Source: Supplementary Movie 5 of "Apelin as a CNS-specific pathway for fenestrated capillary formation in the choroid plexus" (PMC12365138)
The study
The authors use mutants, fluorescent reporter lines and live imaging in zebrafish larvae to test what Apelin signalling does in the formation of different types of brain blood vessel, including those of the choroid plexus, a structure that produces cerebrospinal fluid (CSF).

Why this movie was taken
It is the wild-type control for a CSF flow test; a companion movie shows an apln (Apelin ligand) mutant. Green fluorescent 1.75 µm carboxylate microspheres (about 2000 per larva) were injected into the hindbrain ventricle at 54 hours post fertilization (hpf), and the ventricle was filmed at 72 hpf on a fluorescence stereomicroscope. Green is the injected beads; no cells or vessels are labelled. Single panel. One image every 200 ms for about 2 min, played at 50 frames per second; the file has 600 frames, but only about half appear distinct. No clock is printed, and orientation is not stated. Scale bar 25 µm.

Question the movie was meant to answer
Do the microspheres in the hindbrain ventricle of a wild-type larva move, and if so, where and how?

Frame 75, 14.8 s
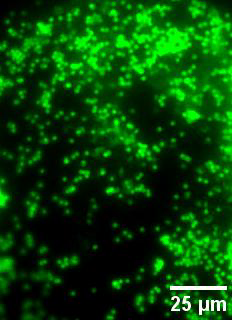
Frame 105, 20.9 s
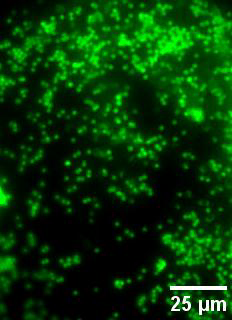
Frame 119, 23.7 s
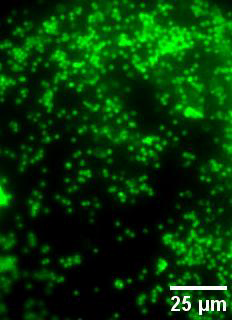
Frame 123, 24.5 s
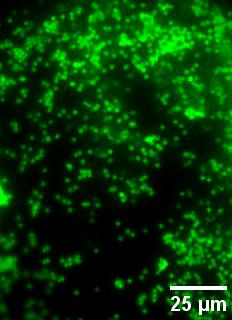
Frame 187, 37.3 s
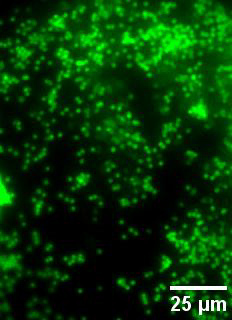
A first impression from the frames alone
Persistent haze and faint arcs may be beads circling too fast or too deep to resolve. The central cluster keeps a diffuse glow among sharp fixed beads. Faint curved streaks border the gap at about 20.5-20.9 s, and streaky or arc-like haze reappears there at about 63-79 s. Ordinary defocus should give round blur or rings, as at the lower edge of the field. Arcs could instead be motion blur, meaning a larger or faster vortex lies below the focal plane and the 5 µm loops are only its slow, in-focus edge. With 200 ms sampling such beads would be missed or aliased, so the measured 3-11 µm/s may underestimate the real flow. Defocused beads and video compression remain strong alternatives.

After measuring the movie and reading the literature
Haze is mostly slow, out-of-focus beads
In one zebrafish larva's brain-fluid movie, the lasting glow and faint arcs are best explained by slow or stuck out-of-focus beads and not a hidden fast whirl, although half of a small extra flicker early in the movie remains unexplained.

Does a fast whirl hide in the haze of this wild-type ventricle? Two things count against a firm no. Once tracked moving beads are masked out, the early haze still fluctuates 12-22% more than matched attached beads (frames 70-400), so the slow beads I could track explain only about half of the excess variance, less in frames 310-400. And the test is weak for a few dim beads at 15 µm/s. Fast filming at several depths is needed and cannot be done here.

The features are partly there. A soft glow persists in the central cluster; two faint curved bands edge the dark gap, clearest in frames 101-113. The later 'arcs' look like round or oval blurred spots.

The bands do not behave like motion blur. With drift removed, the outer patch holds its place for 2.4 s, and the inner band lasts 60 frames and separates into spots. All 21 tracks in and around the arcs peak below 4 µm/s; 13 of 21 are nearly still, though the linker favours slow beads.

The haze is mostly steady. By frames 450-540 its noise is 0.93 times that of matched beads, 0.87 after masking, with haze still in the box; only 1 of 1064 pixels passes the control's 95th percentile, and earlier windows give 3-8% against 5% expected. In frames 70-140 the masked excess grows with the time interval, which suggests slow change; in frames 200-300 it shows no trend, so that window cannot decide. Injected blurred beads at 50 µm/s, or brighter ones at 15, raise the measure well above what is seen, and recompression leaves this detectable.

I put slow or attached out-of-focus beads as the main source at about 75%, and a small hidden moving population at 12-15%.

One true larger circulation exists but is slow and resolved: 86% of 258 moving steps run counter-clockwise round the cluster edge, 7-21 µm out, beyond all 200 shuffles, at 0.75 µm/s on average. It is not centred on the gap. Its driver is untested.

Midline haze repeats in the one apln mutant movie, with ratio 0.90-1.19; one larva per genotype allows no comparison. The paper reports only that beads move; its Supplement Fig. 10 and Fig. 6 show no beads. Ventricular vortices, and speeds underestimated by limited resolution, are already in print.

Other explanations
(1) A fast or deep unresolved whirl is the main source of haze and arcs: ~5%. For: early excess survives masking (1.22). Against: arcs keep their place; haze outlasts the excess; brighter or faster injected beads raise the measure far above what is seen.
(2) Mostly static or slow haze plus a small hidden moving population deeper down: ~15%. For: half the early excess is unexplained, and dim 15 µm/s beads barely register. Against: the frames 70-140 residual grows with interval, which favours slow motion. 
(3) Haze itself mainly a codec or display effect: ~5%. Against: spots persist and move coherently; no strong key-frame period. Recompression itself changes the measure little in haze (1.28 to 1.20-1.27) but lowers controls, so codec effects on the ratio are not excluded.
Residual drift is a contributor, not a full rival: top and bottom drift differ by ~3-4 px over the movie.

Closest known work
Nearest, opened: PMC12344991, beads in 2 dpf zebrafish ventricles at 13.1 Hz plus a flow model: cilia-driven vortices, modelled peak 26.7-27.9 µm/s. Same: vortices in ventricles. Differs: earlier stage, no haze test.
Opened: PMC9495466, model at 2 dpf; says in vivo speeds (~10 µm/s) are underestimated because time and space resolution were limited. Same: the reader's underestimation idea. Differs: no 72 hpf beads.
Opened: PMC10013924, circling beads in the central canal of ccdc57 mutants; different place.
Not opened: PMC4915066 (abstract). The primary tracking study behind PMC12344991 could not be read.
Left as new: only this larva's measurements; no new principle.

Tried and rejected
Arcs or flow centred on the dark gap (148,103): beads run counter-clockwise left, clockwise right; 61% counter-clockwise of 274 steps. My claim that slow tracked beads account for ~85% of early excess: rejected by masking. Duplicate or odd/even frames: none. Key-frame period: none strong. Fast in-focus chains: 1 at 7-12 µm/s, 0 at 12-20, 13 at 20-55, scattered and possibly chance links; the test recovers 5 and 10 µm/s injections but not 20 or 35, so it is blind above ~10. Track maximum 4.8 µm/s is bounded by the linker gate. First recompression run gave no output, redone. A mutant best-centre fit (0.35 v shuffle maximum 0.335, 200 shuffles) also exceeds shuffles but is weaker; not compared further.

